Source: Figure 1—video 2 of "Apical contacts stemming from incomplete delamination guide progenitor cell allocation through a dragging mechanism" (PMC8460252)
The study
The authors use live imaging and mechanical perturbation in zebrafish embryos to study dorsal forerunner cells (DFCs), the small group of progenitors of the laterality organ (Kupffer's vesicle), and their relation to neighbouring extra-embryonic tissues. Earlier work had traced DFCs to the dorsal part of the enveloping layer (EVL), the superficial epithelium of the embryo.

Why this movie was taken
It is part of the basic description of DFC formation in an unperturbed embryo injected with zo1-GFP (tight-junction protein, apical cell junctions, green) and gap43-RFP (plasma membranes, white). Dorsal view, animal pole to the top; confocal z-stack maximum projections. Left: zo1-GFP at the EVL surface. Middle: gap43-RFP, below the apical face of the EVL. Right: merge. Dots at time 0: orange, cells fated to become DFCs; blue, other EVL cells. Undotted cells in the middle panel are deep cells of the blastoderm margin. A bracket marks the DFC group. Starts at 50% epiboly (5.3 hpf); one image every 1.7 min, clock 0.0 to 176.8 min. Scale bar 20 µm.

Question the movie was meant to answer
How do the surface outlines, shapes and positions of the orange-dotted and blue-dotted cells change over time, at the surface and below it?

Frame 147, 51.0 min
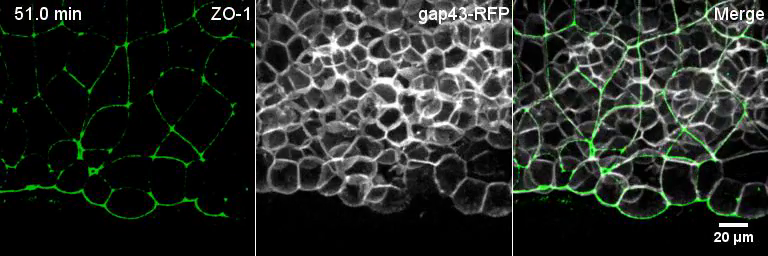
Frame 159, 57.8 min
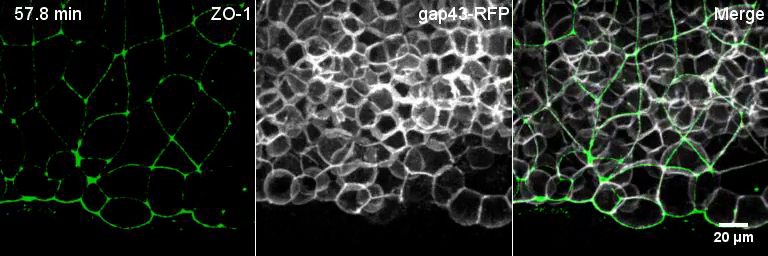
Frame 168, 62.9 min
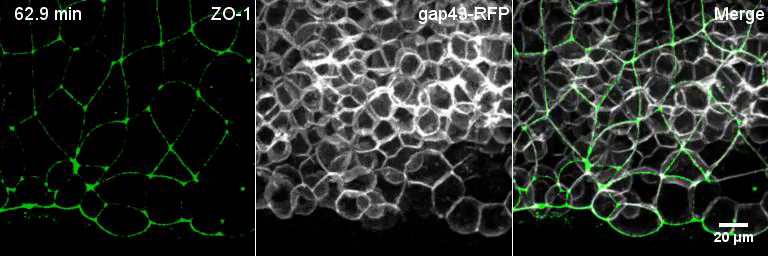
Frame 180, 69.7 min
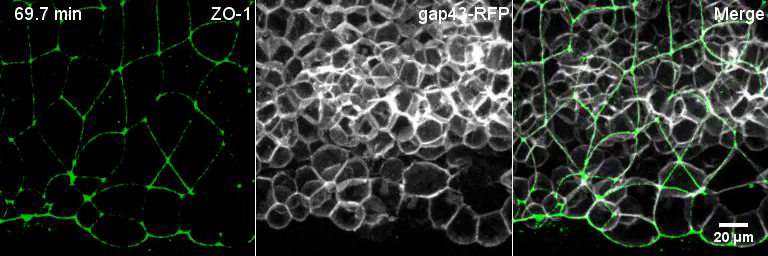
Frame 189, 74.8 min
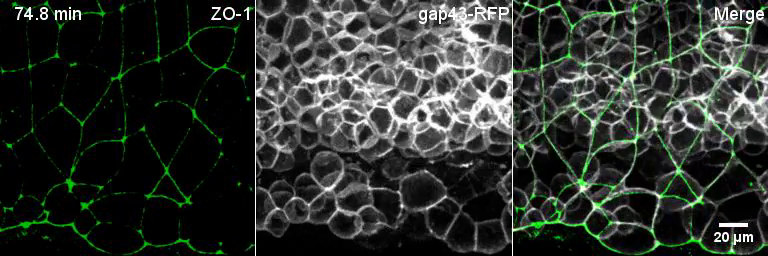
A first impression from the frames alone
Separate constricted apices merge into two multicellular rosette-like foci. Seen: apices first shrink one at a time, then gather. One border focus collects slits and bars until bodies fan out from it like petals (127.5–141.1 min), and a second dense focus with its own fan of bodies is present on the other flank by 141.1–142.8 min, across a bow of broad EVL cells. On that second flank the bodies form a single-file arc at 76.5–100.3 min and a compact cluster later. Inference: shrinking and removal of junctions between neighbouring DFCs may convert a one-cell-deep row into rosettes, so surface remodelling would create the first DFC clusters before internal adhesion does. Rosettes made by apical constriction are known in other tissues.

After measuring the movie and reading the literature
Shrinking cell tips crowd at yolk-edge spots
In one fish embryo, the shrinking outer tips of several future laterality-organ cells crowd into one spot on the yolk border on one flank, but whether they fuse is unresolved, and much of the bright spot is junction protein lying on the yolk side.

The tests that would decide this could not be run: there is no depth-resolved stack, no perturbation, and no second embryo with live ZO-1. What follows concerns one embryo.

Dorsal forerunner cells (DFCs) leave the surface by shrinking their outer faces while holding on to the yolk border. The first reader proposed that separate shrinking apices merge into two multicellular rosettes, turning a row of cells into clusters before the cells adhere.

Gathering is seen at one of two foci. On the left, the DFC stretch of border closed from about 39 um to 11 um between 76 and 150 min while the adjoining broad EVL cells widened from about 66 to 86 um (kymograph). Drift or scaling cannot make neighbouring stretches move in opposite ways. Small separate outlines remain inside until about 130 min. Four resolvable vertices become two, which fits crowding below resolution or true merging; the leftmost vertex is not continuous.

Two corrections matter. First, much of the dense spot lies on the yolk side. Puncta appear there from about 30-55 min, grow roughly fortyfold beside the left group, stay near background under the bow, and condense. The build-up is present at both foci but absent beside two in-frame right-flank DFC slits until at least 112 min. Membrane label is almost absent early in one panel, though the merge shows some. That these puncta belong to the yolk syncytial layer is inference.

Second, the right focus does not arise in view. It enters from the image edge, and its abrupt appearance coincides with a re-framing. Neither of two arc apices had joined it by 150 min, so conversion of the arc into a rosette is not shown. The arc bodies already touch at 76 min, so the order 'surface first, adhesion second' is untested.

Of three other movies viewed, one shows broad actin foci with fanned bodies, one shows many side-by-side attachments, and one shows isolated cells.

The source paper plots the central fact: Fig 1E follows these apices crowding as separate domains through 170 min, with the yolk-side masses visible, and Fig 1D marks crowded apices. Its text covers constriction, attachments, and coalescence by protrusions and E-cadherin. Multiple focal points becoming one are already reviewed for this organ.

I conclude that separate attachments on the left flank are brought together by local collapse of the border (about 70%); a shared-vertex rosette is possible (about 25%) but unproven. The least described part is the yolk-side ZO-1, resting on one embryo and overexpressed protein.

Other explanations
1. True rosette: several DFC apices sharing one vertex after loss of the junctions between them (about 25% for the left focus; untestable for the right). For: petal-like bodies; four peaks reduced to two; slits unresolvable from about 136 min. Against: Fig 1E still draws separate domains at 170 min. Saturation and projection hide the end state.
2. Dense foci are only yolk-side ZO-1 without DFC apices. Rejected as the sole cause, because vertices and slits converge on the left focus; it accounts for much of the brightness.
3. Yolk-side puncta are remnants shed by detaching DFCs, as seen left on the margin in Fig 8-video 2, or parts of DFC bodies below. Against: they start at 30-55 min, before the apices close, with little gap43 in the middle panel. For: some red in the merge early and strong overlap late. Not excluded.
4. The right cluster compacts because further cells enter the frame, move or divide. For: focus enters from the edge and 0 of 2 arc apices had joined by 149.6 min. Likely a substantial part.
5. Drift or display. Excluded for the left gathering; explains the abrupt start on the right.

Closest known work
Nearest opened: PMC8460252 (source). Same embryo, same constriction and retained attachments, and Fig 1E plots the crowding. Left as new: measurement of the local border collapse, and the yolk-side ZO-1 build-up at the foci, which the passages read do not discuss.
- PMC4423447 (opened at passages): review; from about 8 hpf DFCs polarise to form multiple focal points within the cluster, later rearranged into one that becomes the lumen. Same: multiple foci, then one. Differs: not traced there to surface apical constriction.
- PMC7062744 (opened at passages; abstract): organ rosette associated with cytokinetic bridges. Differs: later stage, another route.
- Oteiza et al. 2008: cited by the source for ingression, ZO-1 puncta and later rosettes; not found in PMC, not opened. From memory the closest precedent for rosettes around apical contacts; a lead only.
- Schwayer et al. 2019: cited by the source for the ZO-1 construct; not found, not opened. From memory reports ZO-1 clusters flowing in the yolk syncytial layer to the EVL border, which may already explain the yolk-side puncta; a lead only.

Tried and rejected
- Two automatic border traces jumped onto inner junctions; replaced by a temporally propagated trace, still unreliable where the border leaves the frame and after the second re-framing.
- Counting apices inside the focus from pixels: abandoned (saturation, 256-px panel, projection).
- Right focus as a sudden event: rejected (re-framing and lateral entry).
- Focus brightness as a measure of merging: rejected (much of it is yolk-side).
- Yolk-side build-up as a general companion of DFC apices: not supported, near background at the border holding the two right-flank slits.
- Searches for Oteiza 2008 and Schwayer 2019 did not return them.

